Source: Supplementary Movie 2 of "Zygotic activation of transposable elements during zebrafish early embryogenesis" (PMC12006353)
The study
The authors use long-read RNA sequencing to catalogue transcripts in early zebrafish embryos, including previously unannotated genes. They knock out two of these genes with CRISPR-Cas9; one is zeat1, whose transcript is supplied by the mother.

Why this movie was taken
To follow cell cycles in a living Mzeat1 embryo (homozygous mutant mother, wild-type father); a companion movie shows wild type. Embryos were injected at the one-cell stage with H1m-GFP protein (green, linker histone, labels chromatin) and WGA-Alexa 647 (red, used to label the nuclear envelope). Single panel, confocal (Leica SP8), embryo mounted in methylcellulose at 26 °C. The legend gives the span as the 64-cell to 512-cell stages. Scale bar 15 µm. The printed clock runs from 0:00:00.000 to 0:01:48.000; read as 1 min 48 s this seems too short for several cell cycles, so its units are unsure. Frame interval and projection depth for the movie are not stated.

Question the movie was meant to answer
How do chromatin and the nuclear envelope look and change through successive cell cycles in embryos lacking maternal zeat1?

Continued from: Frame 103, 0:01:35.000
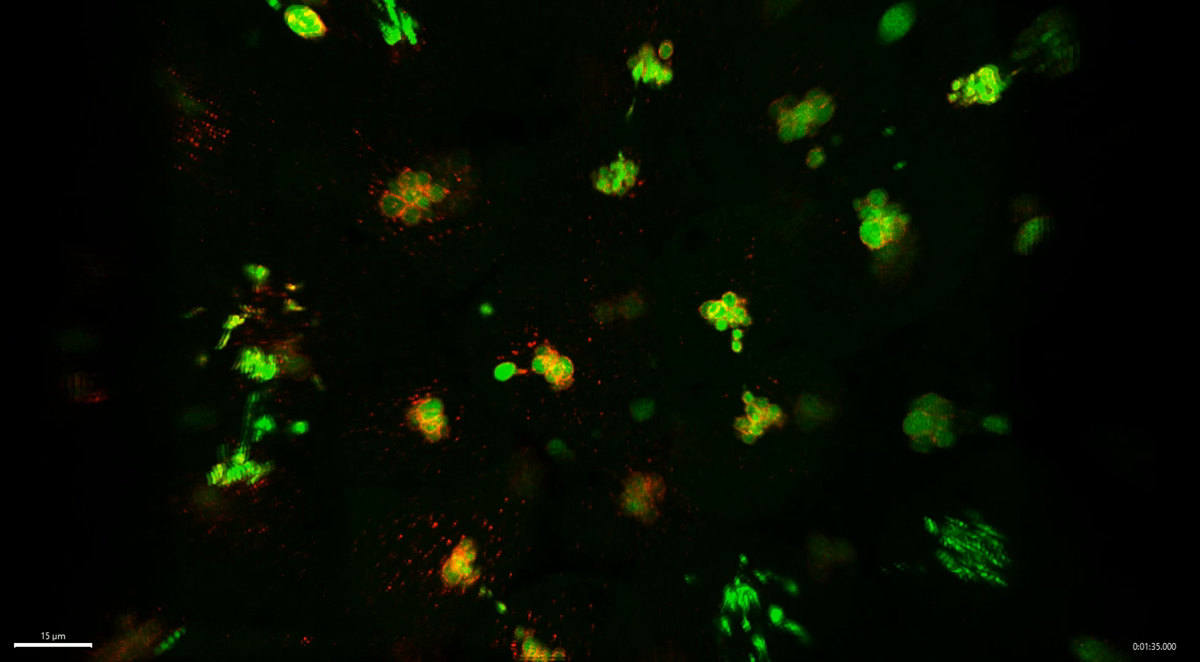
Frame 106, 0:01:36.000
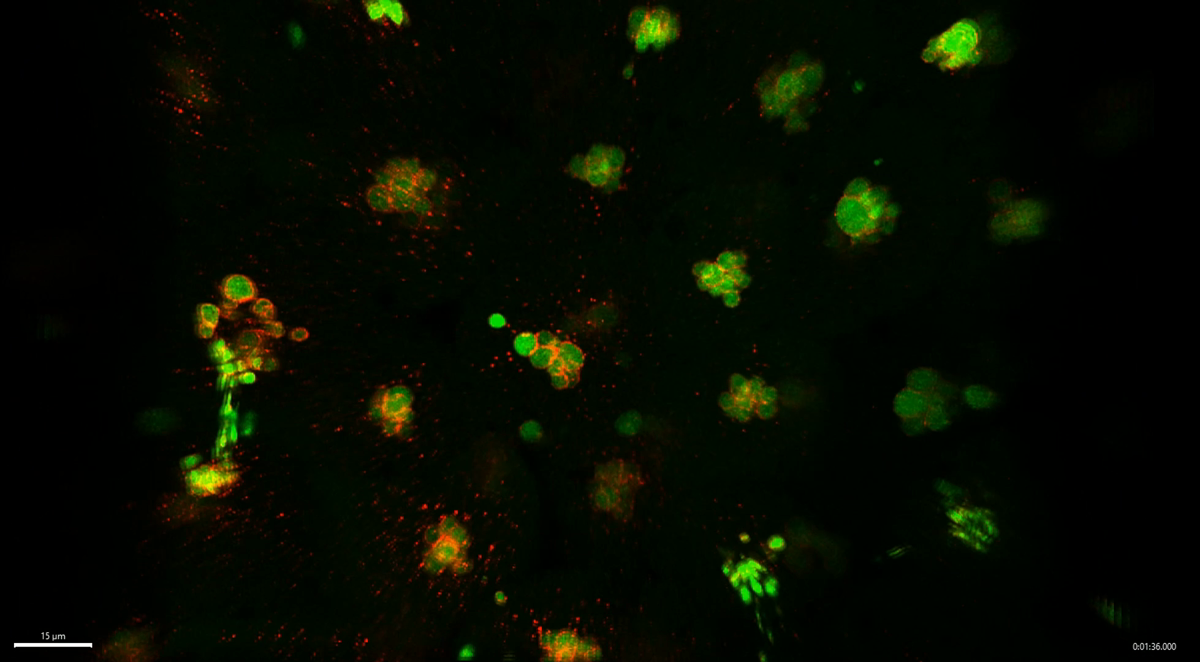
The blastomeres are now gathering stray chromatin into their nuclei. The left-central round H1m body, left behind by the lower daughter, now sits against the karyomeres of the upper one, suggesting that the WGA-positive streak was a real link. If it carries chromatin from one plate, the two daughters may now differ in chromosome content. The older WGA-poor body nearby remains separate. At the central-right upper daughter, the two small rimmed bodies have been reduced to one lobe, and a rimmed fragment near the upper-right nucleus now touches it. Membrane fusion or microtubule-driven clustering could do this; contact alone does not prove fusion.

In the far-left cell, chromosomes beyond the upper set swelled into rimmed karyomeres, while chromatin between the sets still forms a condensed, WGA-poor bridge. This strengthens the case for delayed envelope assembly at the midzone.

The lower-right cells have apparently entered anaphase. In one, WGA is returning to outlying chromosomes on the side away from its trailing H1m strands, which probably point toward the sister set.

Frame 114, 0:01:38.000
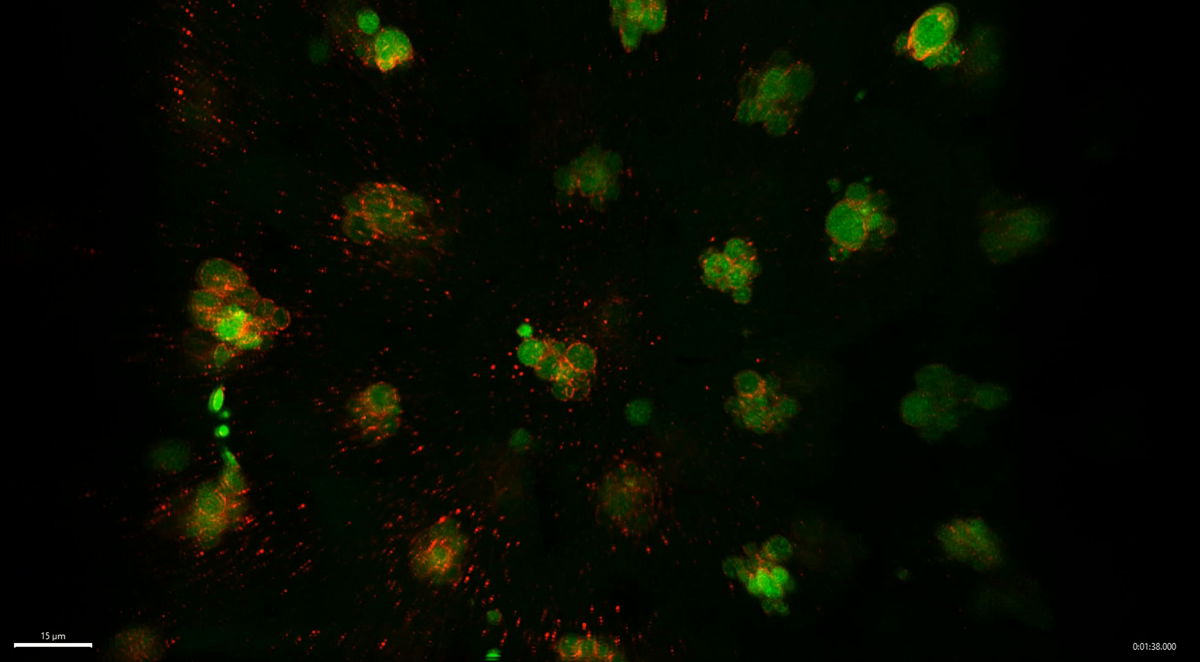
The far-left cell's chromatin bridge has broken up, and its fragments are going different ways. The strand separated into compact, WGA-poor H1m pieces; the lowest has become a tapered tail on the lower daughter, while an elongated piece and two small round bodies remain between the nuclei as possible micronuclei. Breakage under spindle pull or late resolution of DNA links could both produce this, and a link too thin to see may remain. The chromosomes beyond the upper set have drawn into one WGA-partitioned cluster, whose midzone-facing chromatin is still the most condensed, consistent with delayed envelope assembly and decondensation there.

The older WGA-poor body, about 3 µm wide, moved roughly 8 µm within the last clock unit to touch the left-central nucleus, which itself barely moved. Dynein-driven transport along the aster is a plausible mechanism, but contact in this view does not prove fusion, or even the same depth.

The lower-right chromosomes became rimmed karyomeres within about two clock units, and their trailing strands are no longer visible. That cell's late exit therefore still permits rapid nuclear rebuilding.

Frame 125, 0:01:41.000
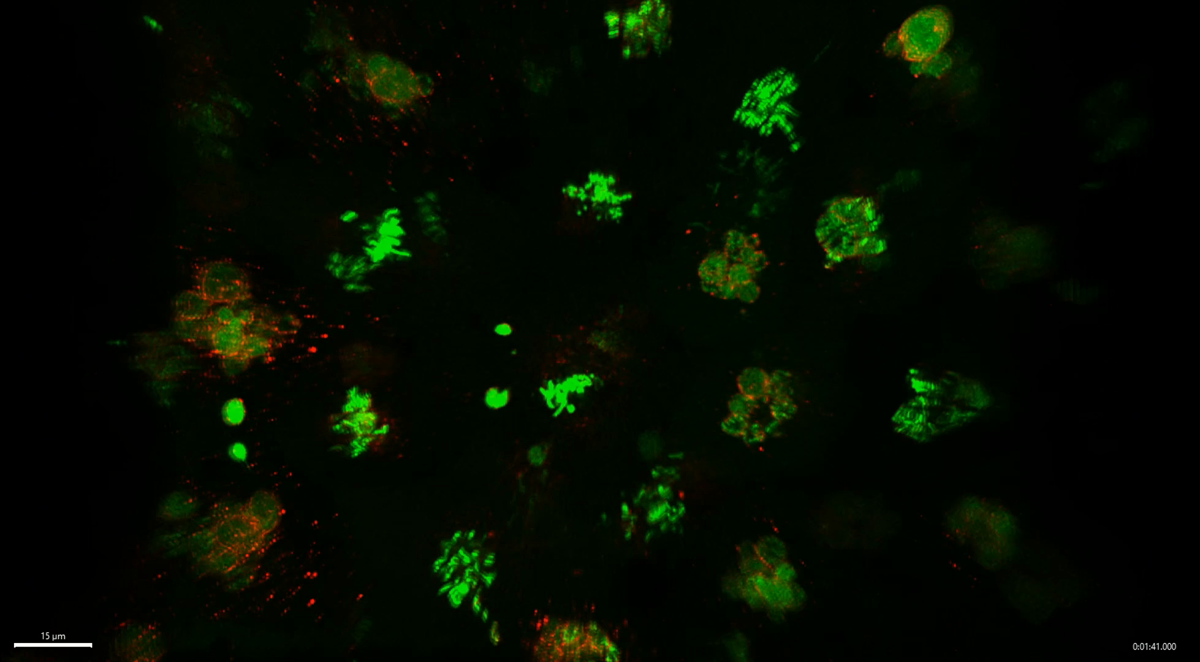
The blastomeres enter a fifth mitosis, eight to nine clock units after the last, and many do so before their karyomeres have fused. In two central-right nuclei, H1m condenses inside separate WGA-rimmed lobes, so each karyomere seems to prepare for mitosis in its own compartment. The upper-left and upper-right cells lost their rims first, but a large oval nucleus in the far upper-right corner, with small lobes attached, remains in interphase. In the upper-left cell, residual WGA briefly flanked both ends of the elongated chromatin, probably envelope remnants drawn toward the spindle poles; several chromosomes now lie off its forming plate. The far-left nuclei also remain in interphase with dense WGA puncta, keeping their late offset.

Envelope breakdown tests which stray bodies had truly been incorporated. In the left-central cell, the chromosomes and two compact H1m bodies now lie apart, so the apparent rejoining was probably contact or clustering, without full integration. Neither body resolves into individual chromosomes, suggesting abnormal chromatin that the spindle may not capture. The far-left tail has largely merged into its nucleus, while two bridge fragments persist as rounded, WGA-poor bodies.

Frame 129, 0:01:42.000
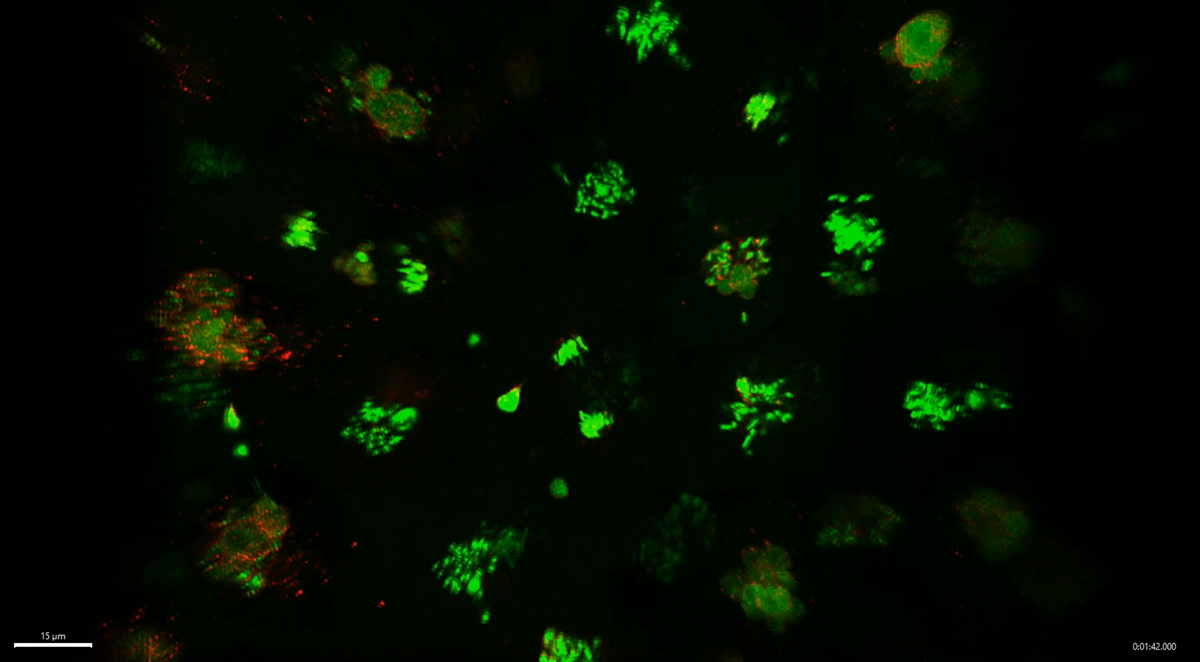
The blastomeres push on through the fifth mitosis, and two cells have separated their chromosomes without first collecting all their chromatin. In the left-central cell, the main sets parted while both compact H1m bodies stayed to one side, supporting my suggestion that the spindle does not segregate them normally. The larger body now has a WGA edge and a point toward the upper set, perhaps drawn out by microtubules or a membrane link, so its lack of WGA was again temporary. Between the upper-left cell's sets lies a hazy, WGA-positive mass with a bright H1m spot: either unsegregated chromatin in membrane or a nucleus at another depth.

Karyomeres can also differ within one cell: the upper central-right nucleus holds discrete chromosomes beside a smoother, undercondensed lobe, suggesting uneven mitotic entry between compartments. Its right-hand neighbour went from WGA-rimmed prophase to a plate-like array within one clock unit, leaving chromosomes on both sides. The far-left nuclei largely remain in interphase, although their WGA puncta are thinning.

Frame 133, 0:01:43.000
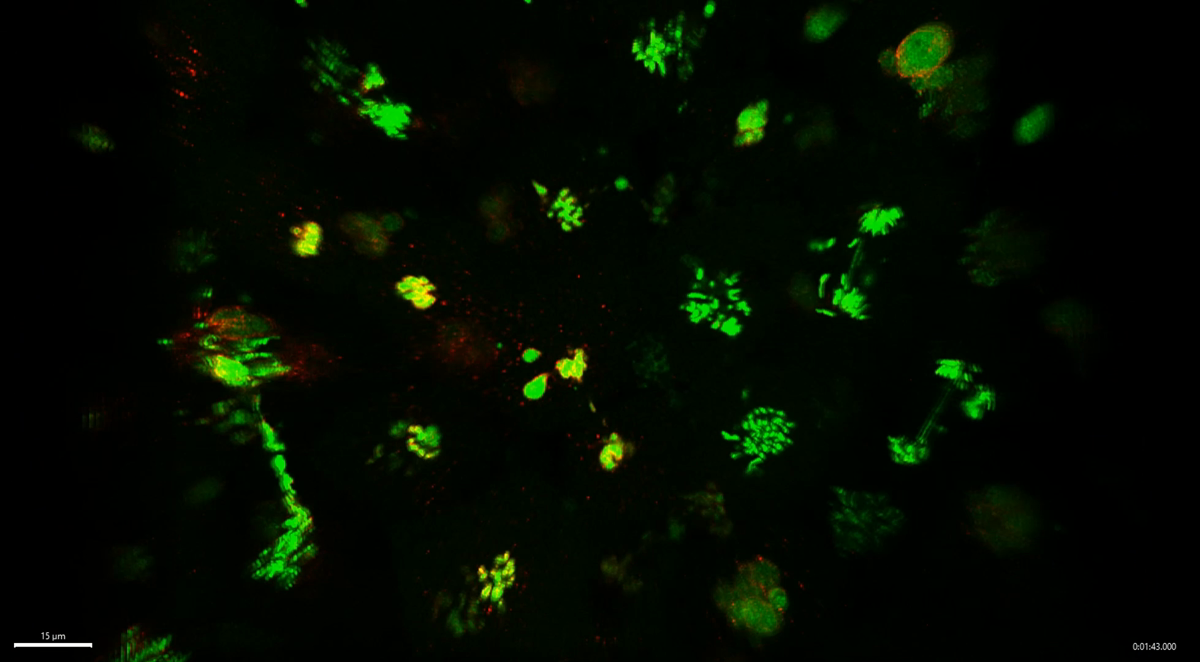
The blastomeres now span interphase to early nuclear rebuilding, and the large upper-right corner nucleus still has not condensed. The two far-left nuclei, sisters from the last division, have finally condensed and lost most of their WGA. From the lower one, H1m-labelled chromatin runs about 30 µm in a beaded chain toward its sister, through the place where the old bridge fragments lay. A thin H1m strand was already rising from that nucleus just before breakdown, so a link may have persisted across interphase and been exposed as the envelope went, although scattered chromosomes reaching along the spindle could look similar.

Two right-hand cells entered anaphase with thin H1m threads between their sets, so bridges recur in this cycle; the upper one also left whole chromosomes off to the side. In the right-edge cell, the upper chromatin is in two clusters, possibly a multipolar spindle or one uneven set.

The undercondensed central-right lobe is now condensed and rim-free, so uneven mitotic entry between karyomeres was only a short delay.

In the left-central cell, WGA coats both daughter sets, while its two compact bodies stay outside, mostly uncoated. That again supports their exclusion from normal segregation.

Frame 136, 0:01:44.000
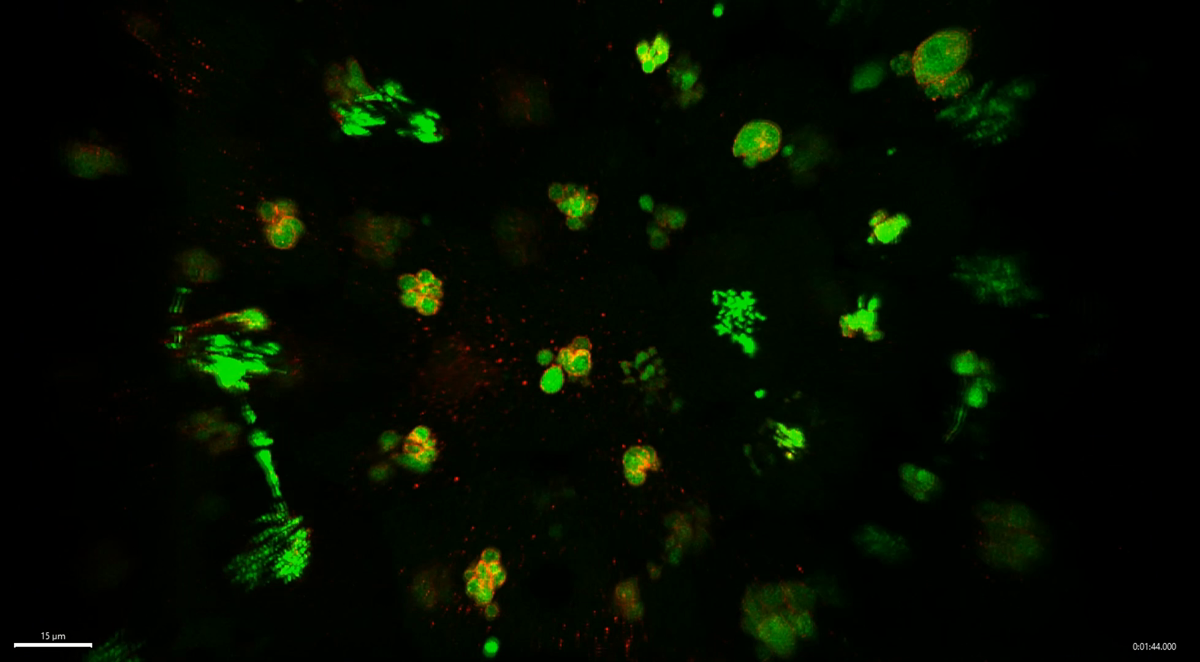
Most blastomeres are now leaving the fifth mitosis, and nuclear rebuilding again pulls stray chromatin toward the nuclei. In the left-central cell, daughter sets have swollen into WGA-rimmed karyomere clusters, and both compact bodies have moved back against the upper daughter, still lacking clear rims. They stayed outside during mitosis and returned afterwards, so their association is probably repeated clustering, perhaps along the aster, without integration.

In the upper right-hand cell, the thread and separate side chromosomes are no longer visible; its lower daughter has lobes and arms, suggesting that some were gathered in. WGA is returning there. The right-edge cell still trails an H1m tail from its upper chromatin. Of two neighbouring central-right cells, the lower now shows a compact set regaining WGA, apparently past anaphase, while the upper remains condensed and WGA-free.

The far-left chain now shows gaps between elongated H1m pieces: either a link snapped, or these were always separate chromosomes, which weakens my persistent-link idea.

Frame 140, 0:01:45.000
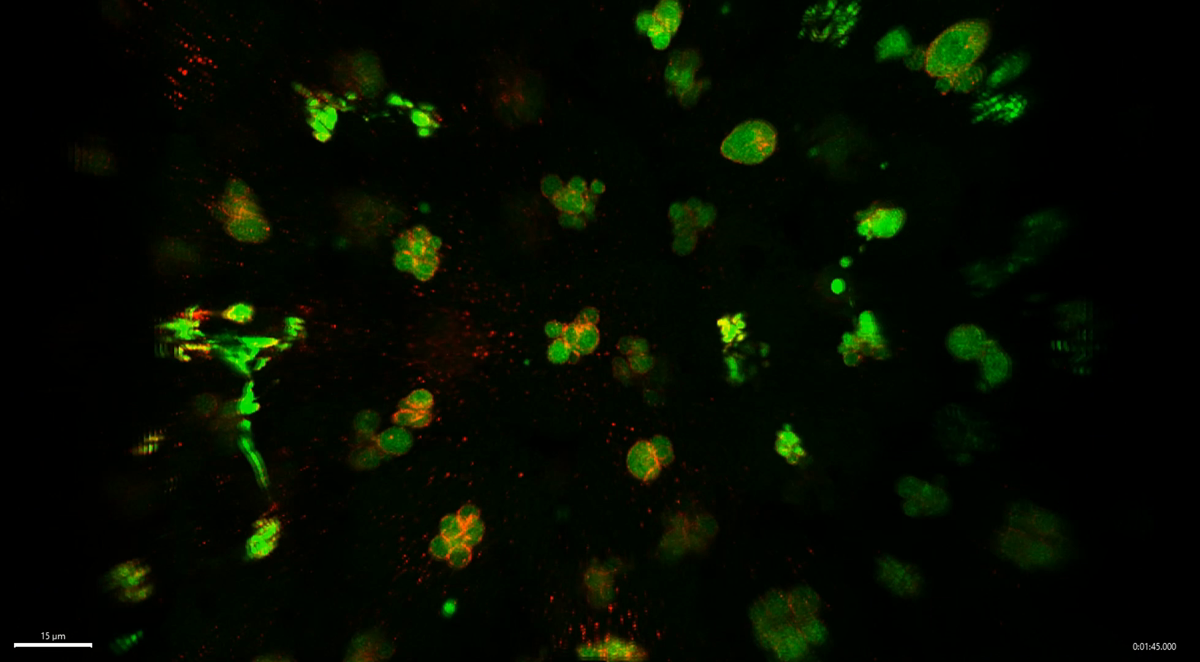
The blastomeres are completing the fifth mitosis, and chromatin between daughters is again the last to be enclosed. The two far-left nuclei are dividing while an H1m chain still runs between them. The lower one's chromosomes have gathered into a compact set regaining WGA. The upper one's chromosomes are drawn out sideways into two arms, with WGA returning mainly at their outer ends, as poleward edges do elsewhere; the mass between stays condensed, and the chain hangs from it. This fits one spindle pulling a set to each side while the leftover bridge tethers its middle, but extra poles are possible; the spindle is unlabelled.

In the upper right-hand cell, two rounded, WGA-poor H1m bodies and a smaller fragment now line up between the daughters, so not all of the stray chromatin was gathered in.

The left-central compact bodies now look like dimmer, WGA-edged lobes in the karyomere cluster. This weakens my claim of association without integration, although fusion remains unproven.

The central-right chromosome array has become a small WGA-coated set with fainter H1m beside it, probably its sister set or trailing chromatin, so anaphase and early envelope return occurred within one clock unit.

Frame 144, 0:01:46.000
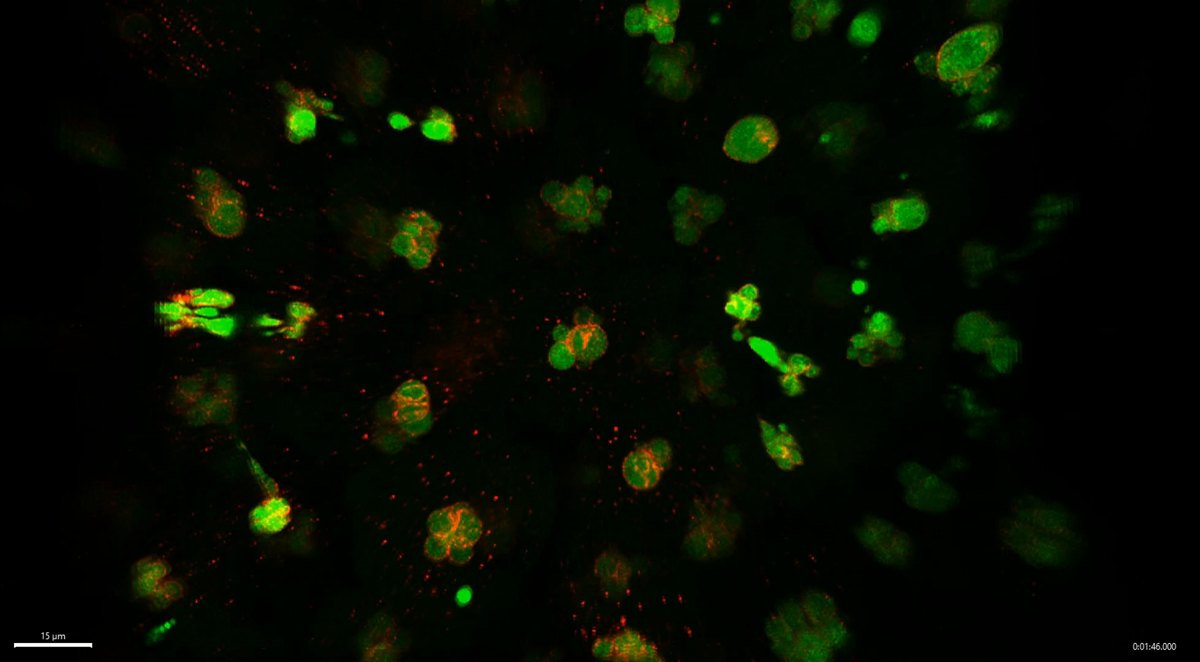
The upper far-left nucleus has separated its chromatin into left and right groups, each with WGA concentrated at its outer end and condensed, WGA-poor H1m facing inward. That is the pattern of a two-way division with trailing chromatin, so together with the lower daughter the three bright groups need not come from one multipolar spindle. A faint lobed nucleus has appeared beside the lower daughter, probably its own sister at another depth. The long bridge has gone; the lower daughter has rounded up, keeping only a thin, dimmer tail that points back toward the upper pair. Breakage and recoil fit this, though late untangling of the DNA could free it too.

In the central-right cell, both sets are now WGA-rimmed karyomere clusters, with a condensed, WGA-poor wedge of H1m trailing between them. In a late-dividing cell above the upper-left daughters, scattered anaphase fragments are mostly gone, leaving one round body beside the right-hand daughter. One compact body also persists between the upper right-hand daughters as karyomeres form below it, so enclosure of midzone chromatin still lags.

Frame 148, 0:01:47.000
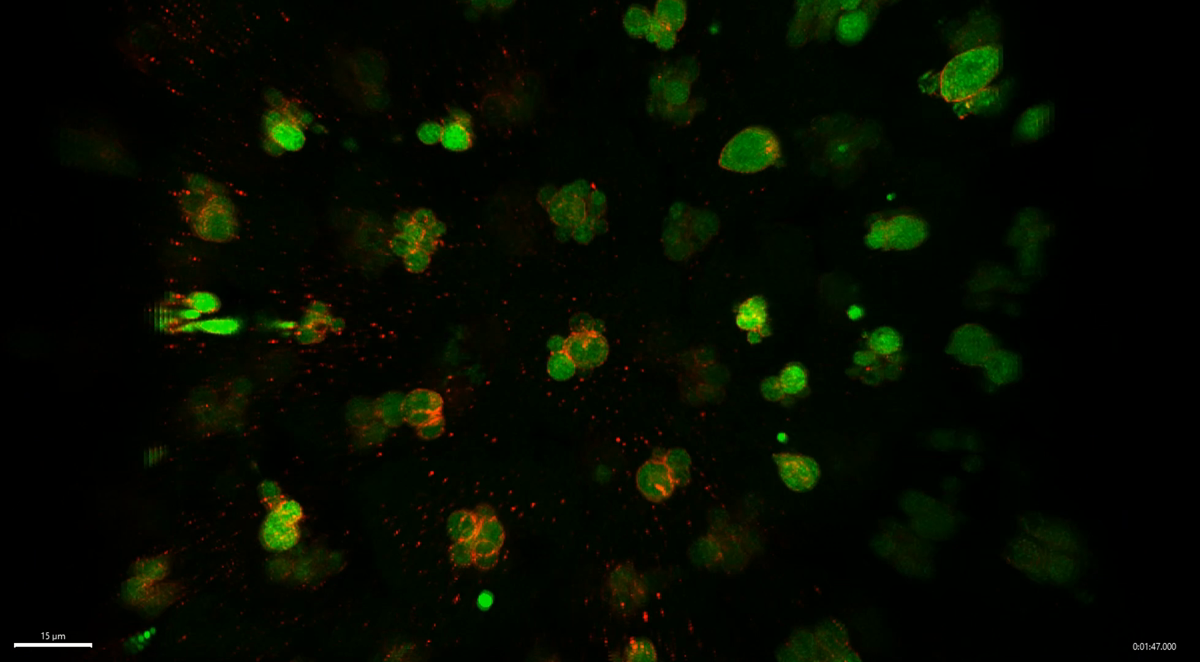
The blastomeres are turning much of their trailing chromatin into nuclear lobes, so late envelope assembly at the midzone often delays incorporation without preventing it. In the central-right cell, the condensed wedge has given way to a rounded, WGA-edged lobe on the lower daughter. The far-left lower daughter's tail has shortened to a rounded lobe with a faint tip, and the round body in the late upper-left cell has dimmed, enlarged and met the right-hand daughter. Decondensation with nuclear import, plus clustering toward the nucleus, would explain all three, although contact does not prove fusion.

Rescue is incomplete. The upper right-hand midzone body and another below the bottom-central nucleus remain compact and WGA-poor, probably micronuclei, and a small body sits just off the tapered lower-right nucleus. Condensed H1m still extends between the left and right groups of the upper far-left nucleus, so that division remains partly tethered, while the faint nucleus beside the lower daughter now shows several lobes.

